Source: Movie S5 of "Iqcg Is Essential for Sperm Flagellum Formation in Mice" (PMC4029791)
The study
The authors made mice in which Iqcg is disrupted and compared them with wild-type mice, looking at spermatozoa and at tissues that carry motile cilia, such as trachea and oviduct.

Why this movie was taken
It is the wild-type oviduct recording, the reference for a matching knockout oviduct movie. Oviduct was isolated in DMEM preheated to 37°C, cut into small pieces and filmed live in vitro on an inverted phase contrast microscope (Nikon Eclipse Ti) with a colour digital camera. There is no stain or fluorescent marker; colours come from the optics and camera. Single panel, with no labels, clock or scale bar in the first and last frames. Frame interval, magnification and real duration are not stated. The file has 1129 frames but only about 374 distinct ones, so many are repeats. The paper does not label which parts of the picture are tissue, cilia or loose material.

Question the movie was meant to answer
What movement, if any, do the cilia of a wild-type oviduct piece show in vitro, for comparison with knockout tissue?

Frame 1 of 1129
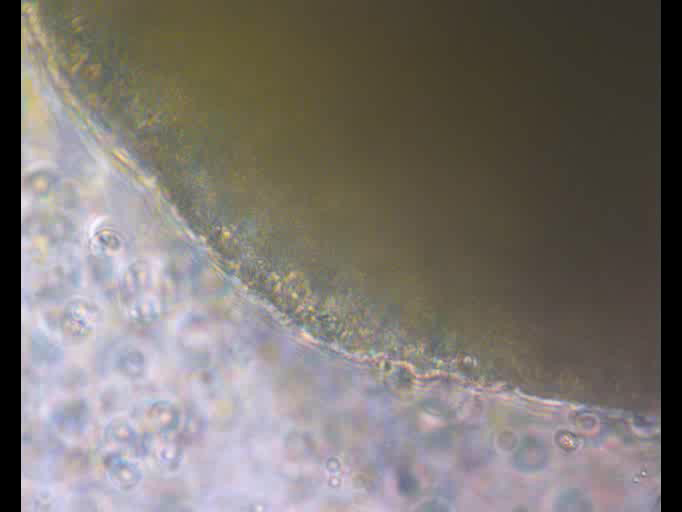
The oviduct moves gametes and embryos with the help of a folded inner lining of multiciliated and secretory cells, surrounded by smooth muscle and an outer serosa. Each motile cilium normally has a 9+2 axoneme, in which dynein motors slide neighbouring microtubule doublets and linkages between the doublets convert that sliding into bending. Arrays of such cilia beat many times a second and push fluid along the surface. IQCG carries a calmodulin-binding IQ motif, and its algal relative, DRC9, belongs to the nexin-dynein regulatory complex that coordinates the dyneins. The experiment therefore asks whether oviduct cilia need it, and this wild-type piece supplies the normal reference.

Here the explant is a thick piece, too dense to see into, with a granular cell layer just inside its curved edge and a thin, refractile margin facing the medium. That margin could be a ciliated surface seen edge-on, or a membrane or connective-tissue border on the cut piece; individual cilia are not resolved. Rounded bodies in the medium, in and out of focus, are probably cells and debris shed during cutting. The edge looks intact, but one still cannot show beating. Flicker along the margin, or steady drift of the loose cells beside it, would be the evidence for active cilia.

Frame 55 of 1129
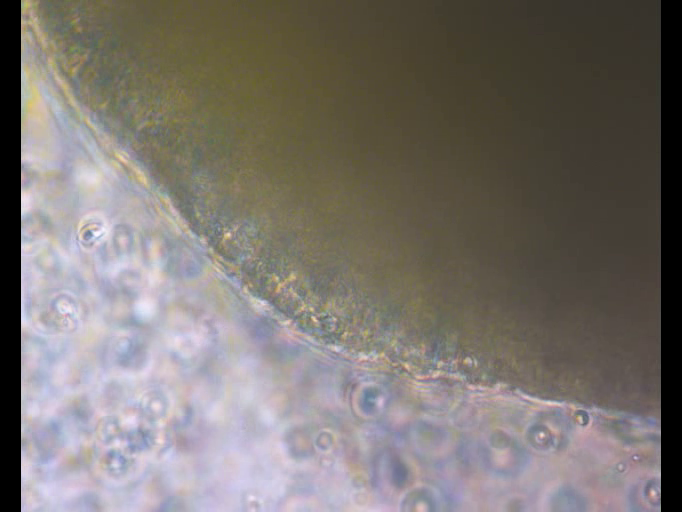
The oviduct margin is shimmering, and the medium beside it is moving. A thin band at the tissue edge redraws its fine pattern from picture to picture, several times more strongly than the medium or the granular layer behind it, while the tissue itself hardly shifts. The shimmer is strongest along the wavy stretch and the bend next to it, and weakest on the straighter margin upstream. A layer of beating cilia would probably do this: mouse oviduct cilia beat at about 23 Hz (PMC2887877), likely too fast for this camera to follow single strokes.

Loose cells near the tissue shift by about one cell width or more in a common direction, roughly along the edge, so a stage shift is unlikely. The flow is uneven: some rounded cells close to the tissue travel farther than the clustered cells farther out, and one beside the wavy stretch also moves slightly outward. Asymmetric ciliary strokes drag fluid along an epithelium, so shimmer and faster transport near the surface fit together. Settling or convection could add to the drift but would not make the margin shimmer. Some cells change focus, so they are probably changing depth.

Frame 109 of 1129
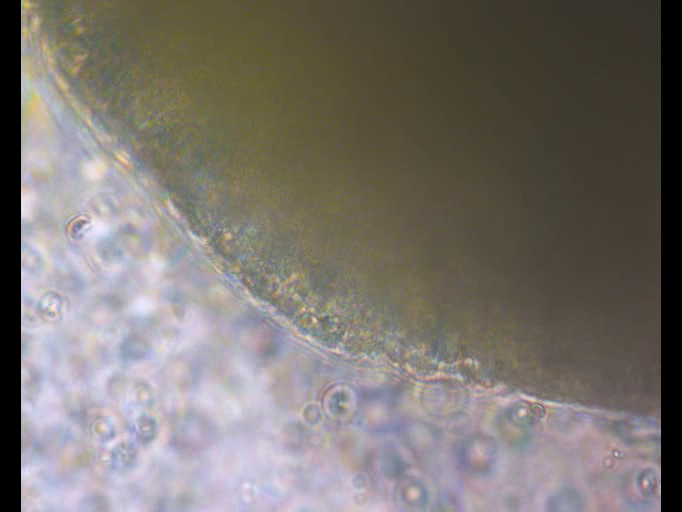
The current along the explant continues in the same direction, and its pattern now fits drive from the tissue surface better than a uniform drift. The small cell almost touching the margin travels farthest, about two to three of its own diameters, while the rounded cell by the wavy stretch moves about one. The clustered cells and those farther out in the medium advance much less. The movement is steady, with no sign of surges that would suggest muscle contraction, and the tissue itself stays put.

Two other cells also move inward, toward the margin, as they drift. Beating cilia would probably do this: fluid swept along the epithelium has to be replaced from the surrounding medium. A wall that only resisted a passing current would slow the nearest cells, so their speed counts against simple bulk flow, although differences in depth complicate the comparison. A faint round body beside the wavy margin barely moves and may be attached. Ciliary strokes are still unresolved.

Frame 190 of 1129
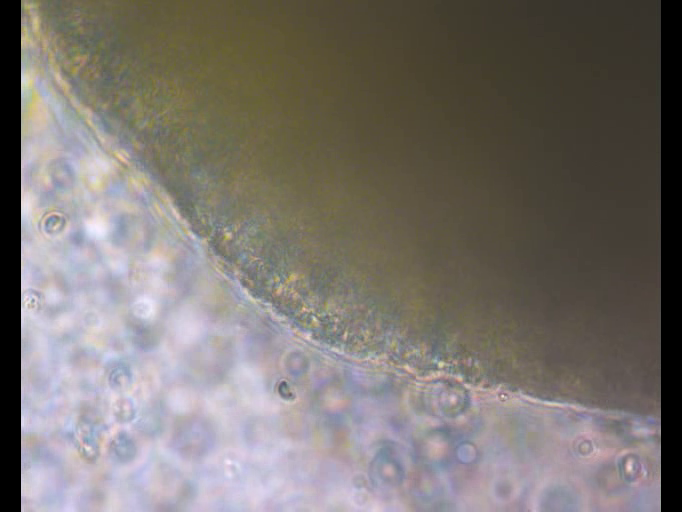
The surface current persists, still running the same way along the explant, and cells near the margin keep outpacing those farther away. The two cells nearest the margin meet, travel as a pair and then part. One is drawn into the margin and lost, while the other slides on until it overlaps the faint round body by the wavy stretch, covering roughly three times the distance of the cells out in the medium. A smaller cell follows along nearly the same path. The faint body stays put as the cell reaches it, which strengthens the idea that it is attached.

Repeated transport along one track, without reversal, is what a sheet of cilia beating in a shared direction should produce, and the loss of one cell at the edge fits fluid being drawn toward that sheet. The sliding cell seems to slow as it arrives, perhaps because it meets the obstacle or weaker local drive. Farther along, two other cells overlap and separate, one of them turning crescent-like, probably by tumbling in the shear or changing depth. Cells farther out still drift, so some background flow may contribute, and no single ciliary stroke is resolved.

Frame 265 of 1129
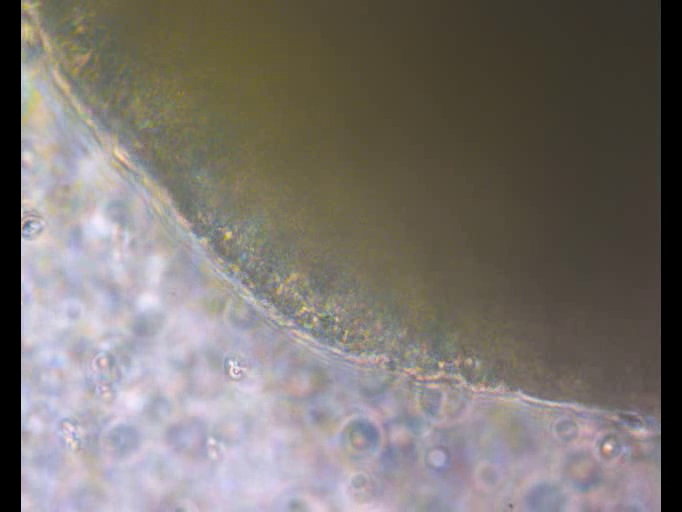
The current along the explant is still steady and still runs the same way, but the surface seems to drive it unevenly. A rounded cell downstream of the wavy stretch follows the curving margin for two to three of its diameters, staying close to it, while the loose cells farther out move only about a third to a quarter as far. This fits ciliary drive at the tissue surface plus a weaker background drift.

At the wavy stretch, the cell that had reached the faint round body slides past it into the margin and is lost there, so the body did not stop it. The smaller cell behind approaches just as directly, then slows sharply, turns slightly outward and blurs over the same body. Ciliated cells may be sparser at this spot, the body may deflect the flow, or the flow may be turning out of the focal plane. The faint body itself keeps its place, which supports attachment. The crescent-like cell turns bright and granular as it drifts, probably by tumbling or changing depth. The margin keeps shimmering, but no single ciliary stroke is resolved.

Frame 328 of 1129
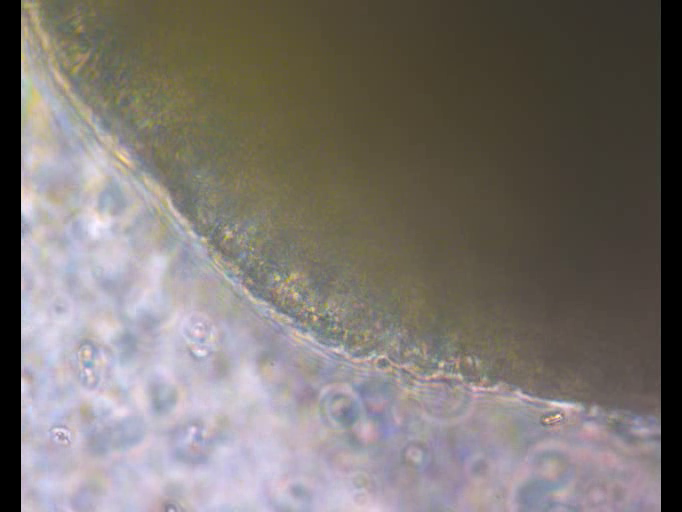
The oviduct surface keeps moving fluid the same way, and the current weakens with distance, which strengthens the case for drive from the tissue. A small, elongated body beside the margin travels farthest and passes a rounded cell slightly farther out, which moves a little under half as far, mainly toward the tissue, until it merges with the margin. The clustered cells far out advance only about a fifth as far or less. Such a gradient is expected when cilia drag the nearest fluid and draw in more from the medium to replace it.

The current also follows the explant's curve: the formerly crescent-like cell runs nearly parallel to the sloping margin, resolves into two lobes, then blurs, probably by turning and changing depth. The faint round body by the wavy stretch is still in the same place while cells go by, so attachment remains the likeliest reading. No single ciliary stroke is resolved.

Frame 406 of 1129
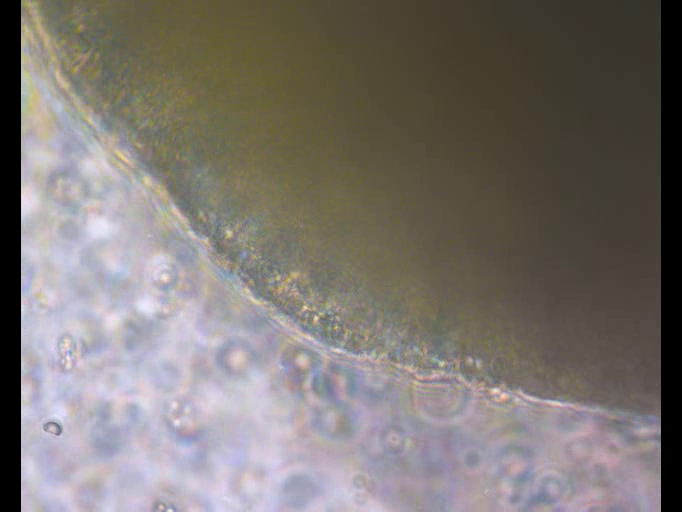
The oviduct surface still drives fluid the same way, and objects touching it are carried along rather than held back. The elongated body draws in until it meets the margin, then keeps sliding along it at a steady pace, about two and a half of its own lengths overall. At a passive wall, friction should slow or trap it, so moving cilia probably carry it, although it may lie at a different depth from the margin seen here.

The two-lobed cell, about two cell diameters out, travels just as far while following the margin's slope, so the weakening of flow with distance is less simple than I described. Either the ciliary drive varies along the explant, or the fast layer is several cells thick. The granular cell clusters farther out advance less than half as far. The lobes separate slightly and lose focus unequally, so they may be two cells. The faint round body by the wavy stretch stays put, further supporting attachment. No ciliary stroke is resolved.

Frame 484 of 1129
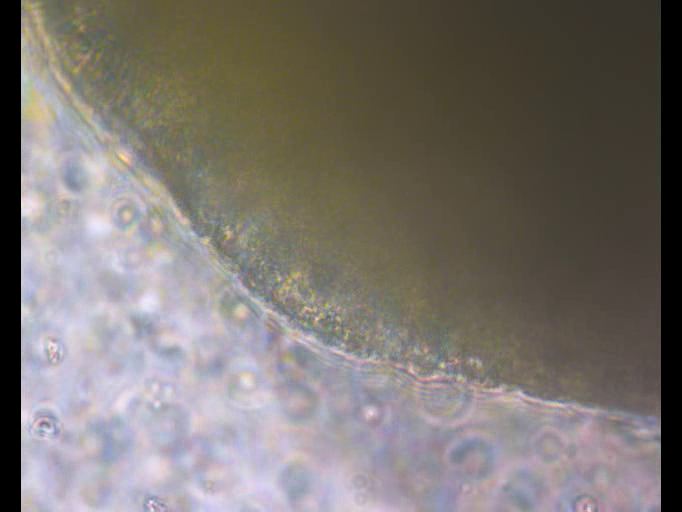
The oviduct surface still drives a directional current, and it now looks like a fast layer more than one cell thick. A rounded cell close to the margin and the leading cell of the two-lobed pair, farther out, each travel about two and a half cell diameters along the explant. The cluster beyond them moves less than half as far, and the outermost cells barely advance. The shimmer still runs without a break from the wavy stretch through the bend, a narrow band no more than about one cell diameter deep. Together with the comparable speeds along the edge, this suggests many ciliated cells beating in a shared direction rather than one small active spot.

The leading cell also draws nearer the margin, as expected if surface flow pulls in replacement fluid. Its partner lags and fades, which supports two separate cells at different depths. The elongated body blends into the margin near the wavy stretch and is lost, so it may have lodged there or left focus. The faint round body nearby stays put. The tissue shows no contraction, and single ciliary strokes remain unresolved.

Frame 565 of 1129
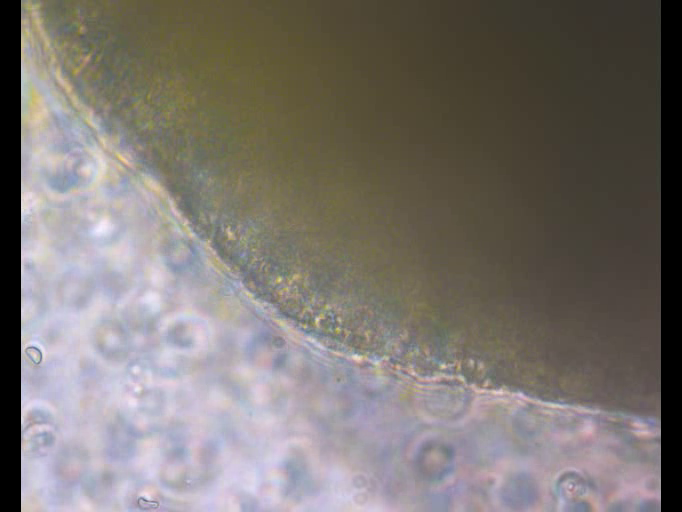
The oviduct surface still drives the current in the same direction, and the fastest transport now appears right at the tissue. A dark, granular body slides along the margin and covers more ground per step than the rounded cell just outside it, elongating and then blurring as it goes. That rounded cell and another about two cell diameters farther out each travel roughly two of their diameters, while the clusters beyond cover about a third as far and the outermost cells barely move. The fast layer therefore seems to be several cells thick, with a quicker zone against the margin where ciliary tips would probably push directly.

A small bright body is drawn almost straight toward the tissue, speeding up until it is lost at the margin, as expected if surface transport pulls in replacement fluid. Two outer bodies now show smooth, cup-like outlines. They may be red blood cells released by cutting, although a focus change contributes. The faint round body stays put, and ciliary strokes remain unresolved.

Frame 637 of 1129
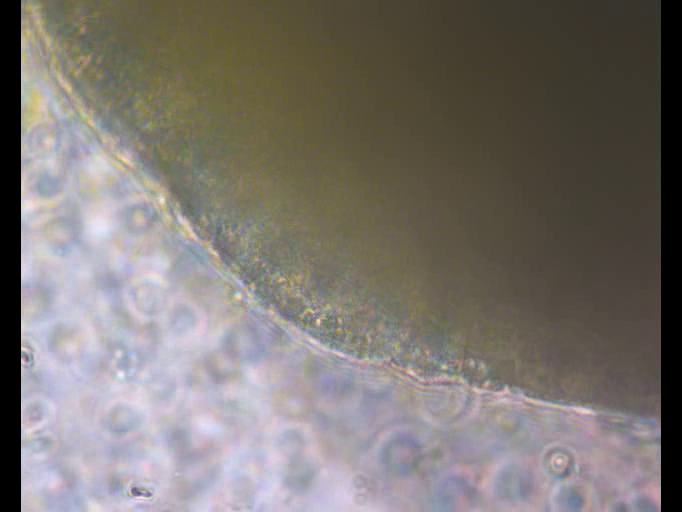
The oviduct surface is still pumping fluid in the same direction, and the fastest transport again lies against the tissue. A small granular body follows the margin at about twice the speed of the rounded cell just outside it. It closes on that cell, then slows and brightens as it meets the edge, so contact or a local change in drive may hold it back. A second small body takes much the same route behind it, moving inward as it goes, which again suggests that replacement fluid is drawn toward ciliated tissue.

The rounded cell advances about one and a half diameters, while the outer clusters cover roughly a quarter of that distance. The cup-shaped outer bodies change outline as they creep along, probably turning in weak shear. Cells about two diameters out overlap and blur, so this interval adds little about the fast layer's thickness. The faint round body stays put. The explant shows no contraction, and ciliary strokes remain unresolved.

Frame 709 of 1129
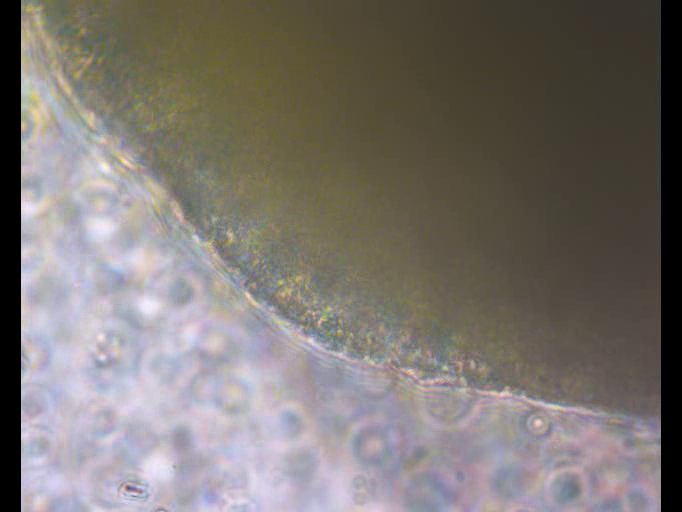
The oviduct surface keeps pumping fluid the same way and also draws fluid in from the medium. The sharply focused round cell upstream of the wavy stretch gives the clearest example: it moves about one and a half diameters, slightly more toward the tissue than along it, and nearly reaches the margin. A darker cell just beyond it covers only about a quarter of that distance. The pull therefore seems to fall off steeply away from the surface, as expected if cilia carry fluid along the epithelium and medium flows in to replace it. Settling or broad convection explains this less well.

Elsewhere, cells one to two diameters from the edge still advance about a diameter or more, the bright granular cluster less, and the cup-shaped outer bodies barely move. The small bright body at the margin slides a little farther, then is lost. The margin splits into finer parallel lines in places and keeps shimmering as strongly as before; moving cilia probably blur into that band, although focus shapes the lines. The attached-looking body stays put, and single ciliary strokes remain unresolved.

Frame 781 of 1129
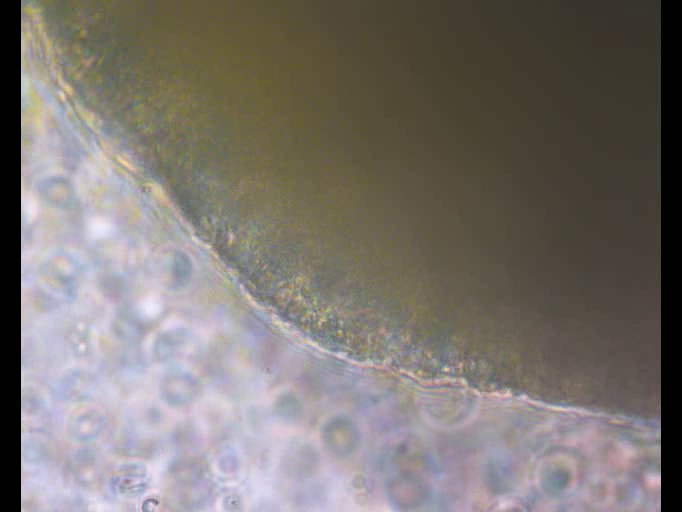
The oviduct surface goes on pumping fluid the same way, and where the explant curves away the current still fans out, as cells there have done since early in the movie. A cell about one diameter from the edge drifts slowly and edges toward the tissue. Cells farther out cover roughly twice that distance, heading along the explant but away from its turning margin. Past the bend, the drift outward is about as large as the drift along the tissue. Fluid already set moving by cilia upstream would probably spread like this at a bend, where the shimmer of the margin is also weaker, though differences in depth could contribute. The steep fall-off with distance that I described is therefore not true everywhere.

Upstream of the wavy stretch, the sharply focused round cell reaches the margin and merges with it, which supports inflow toward the tissue, while the darker cell beyond creeps the same way. A tiny granule nearer the margin outpaces one farther out by about twofold. The outermost bodies barely advance but change outline, probably by turning. The attached-looking body stays put, and single ciliary strokes remain unresolved.

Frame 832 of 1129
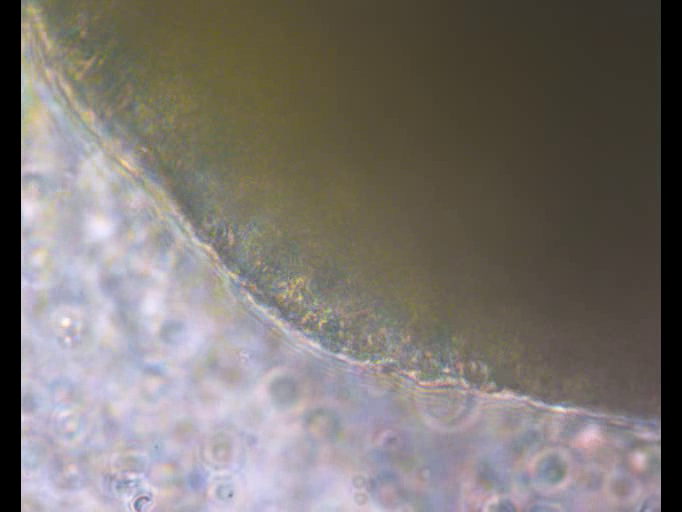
The oviduct surface keeps driving fluid the same way, but this interval shows that the flow probably has depth. A tiny granule near the margin travels most of a cell diameter along it and changes gradually from dark to bright, as a particle does in phase contrast when it passes through focus. Just beyond the bend, the cell nearest the tissue fades as it drifts, while a two-spotted body farther out resolves into several granules. The margin stays sharp, so refocusing alone is an unlikely cause. Cilia on a curved surface would draw in replacement fluid from above and below too, although settling could contribute.

Two cells at similar distances from the edge behave differently: one moves mainly along the tissue by about half to two-thirds of a diameter, the other about half a diameter, more toward it. Across the medium beside the explant, the drift is no slower than in the previous interval, so the drive seems steady. The outermost bodies barely creep, the attached-looking body stays put, and single ciliary strokes remain unresolved.

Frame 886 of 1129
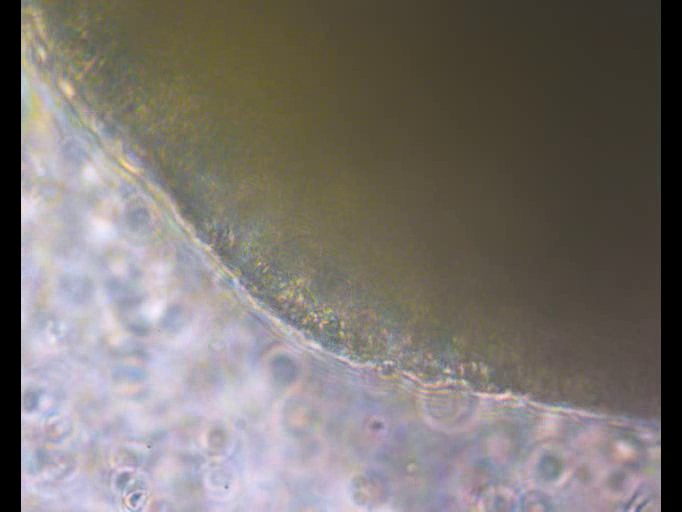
The oviduct surface keeps transporting fluid the same way, and inflow toward it continues alongside. A rounded cell beside the sloping margin comes into focus while travelling a little over one diameter along the tissue, roughly twice as far as most cells farther out. Its pace is close to that of earlier cells near the edge, and the margin shimmers as before, so the ciliary drive seems unchanged.

The rounded cell before the bend moves a little over half a diameter, about equally toward the tissue and along it, while its neighbour moves mainly along it and blurs. The tiny granule outpaces both, then fades to a faint ring. With the margin mostly sharp, these opposite focus changes again suggest movement in depth, as when cilia draw in replacement fluid, although settling could contribute. Bright beads appear on the upper margin and stay there, perhaps lodged cells or a local focus effect. The attached-looking body stays put, and single ciliary strokes remain unresolved.

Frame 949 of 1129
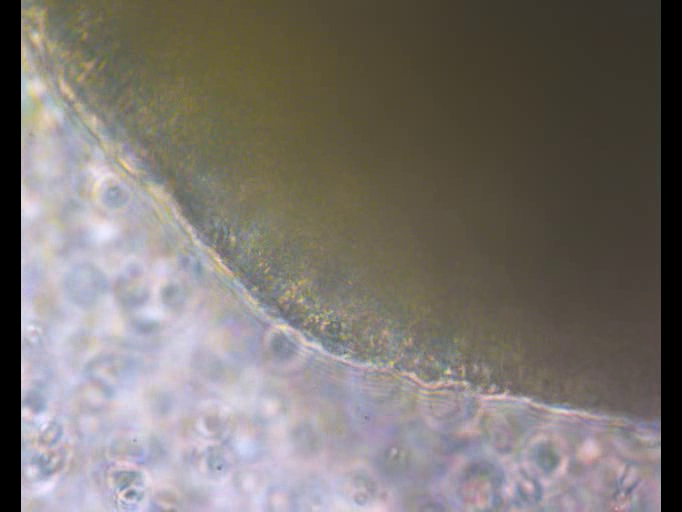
The oviduct surface keeps transporting fluid the same way, and it both draws a cell in and carries it along. The rounded cell before the bend moves steadily by a little over half a diameter, about equally toward the tissue and along it, until it overlaps the margin. Farther along, what appears to be the same tiny granule that had faded to a ring runs up the edge by about two cell diameters, closes on the tissue and darkens. So the granule travels roughly three times as far as the larger cell. Such unequal transport so near the surface probably reflects local differences in ciliary drive or in depth.

The cell beside the sloping margin advances about one diameter along the tissue, while specks and cells well outside it cover about half a diameter. A banded body there becomes granular, probably by turning or changing depth. The bright beads on the upper margin fade in place, which makes lodged cells less likely than a local optical effect. The attached-looking body stays put but fainter, and single ciliary strokes remain unresolved.

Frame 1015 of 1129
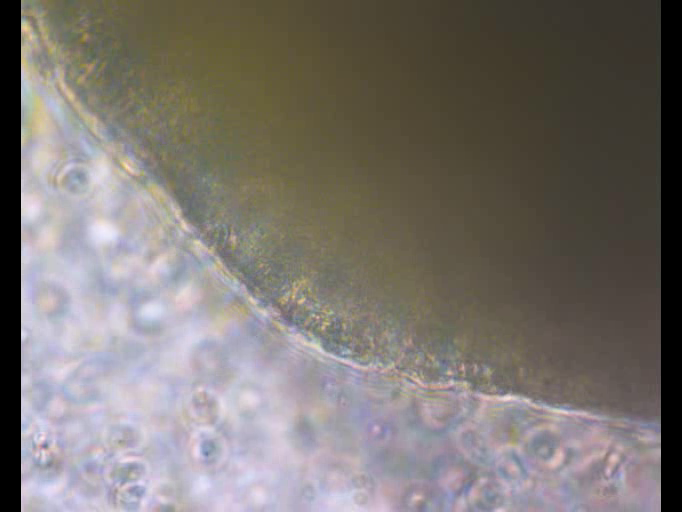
The oviduct surface keeps pumping the same way, and beyond the bend the current continues to leave the tissue. The cell beside the sloping margin comes into sharper focus and travels steadily a little over one diameter, but it now pulls away from the tissue as it goes. Farther out, a blurred round cell becomes clearer while drifting mostly away from the explant. Before the bend, a pair of cells moves about half a diameter, mainly along the tissue and only slightly toward it. Upstream of the wavy stretch the drift still leans toward the tissue. A patch of cilia beating in one direction would probably produce this, with weak inflow behind and outflow ahead. The strongest shimmer, along the wavy stretch and bend, lies between the two, though the explant's curve and closed flow in the dish could also contribute.

The cell that had reached the margin moves slightly farther and then fades; it probably passed above or below the tissue edge, or left focus. Another blurred cell approaches the margin and loses contrast too. The attached-looking body stays almost put, and single ciliary strokes remain unresolved.

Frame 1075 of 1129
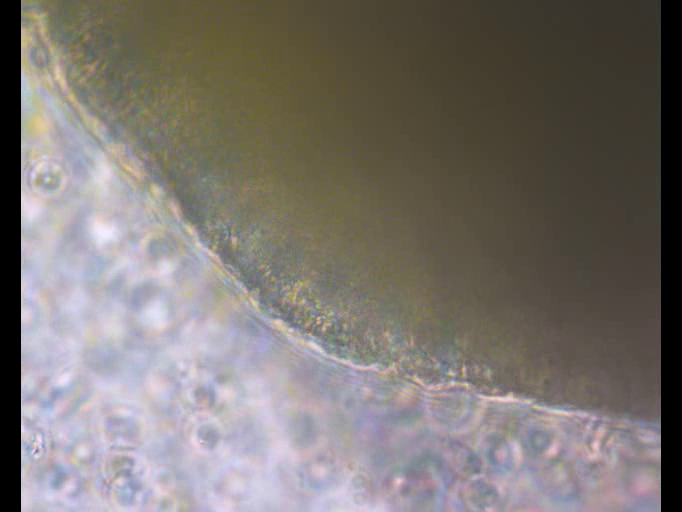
The oviduct surface still drives fluid the same way, with weak inflow before the bend and outflow beyond it, a pattern seen on and off since the start of the movie. The cell beside the sloping margin moves steadily by nearly one diameter, about as much away from the tissue as along it, and sharpens to a bright-centred disc. Before the bend, the paired cells advance just under half a diameter, partly along the tissue and partly toward it, while a banded body farther upstream closes on the margin by nearly one diameter. Cilia beating in a shared direction could sustain both limbs, although circulation in the dish remains possible.

Small granules separate from the upper cell of the pair on its downstream side. They may be debris from it, or particles at another depth overtaking it. A dark oval body becomes distinct within the margin far downstream and creeps along it, much slower than earlier bodies at the surface. The shimmer is weaker there, so drive may be weak, or the body may be held. The attached-looking body stays nearly put as broad, defocused rings. Single ciliary strokes remain unresolved.

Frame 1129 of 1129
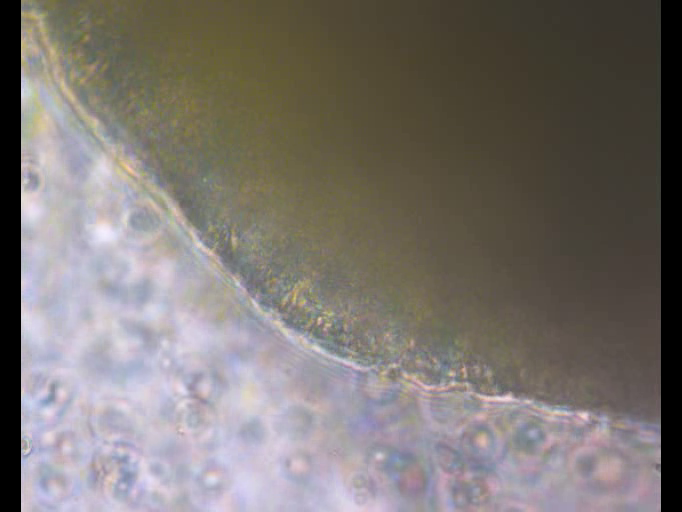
The oviduct surface is still shimmering and still driving the current in the same direction when the recording ends. Beyond the bend, a blurred cell sharpens into a ring as it follows the sloping margin for about one diameter, keeping its distance from it. The bright-centred cell ahead of it drifts about half a diameter almost straight away from the explant. Outflow is therefore not the rule everywhere past the bend; distance or depth probably decides a cell's path.

Before the bend, the lower paired cell closes on the upper one. The small granules pull farther ahead, favouring particles in faster flow. The banded body merges with the margin. The oval body downstream stops advancing and fades, so it may be held there or have left focus.

The margin's shimmer has lasted throughout and is nearly as strong now as at the start. With the persistent one-way current beside it, it makes active ciliary beating in this wild-type tissue very likely. Single strokes were never resolved, so the movie gives no beat frequency or waveform.

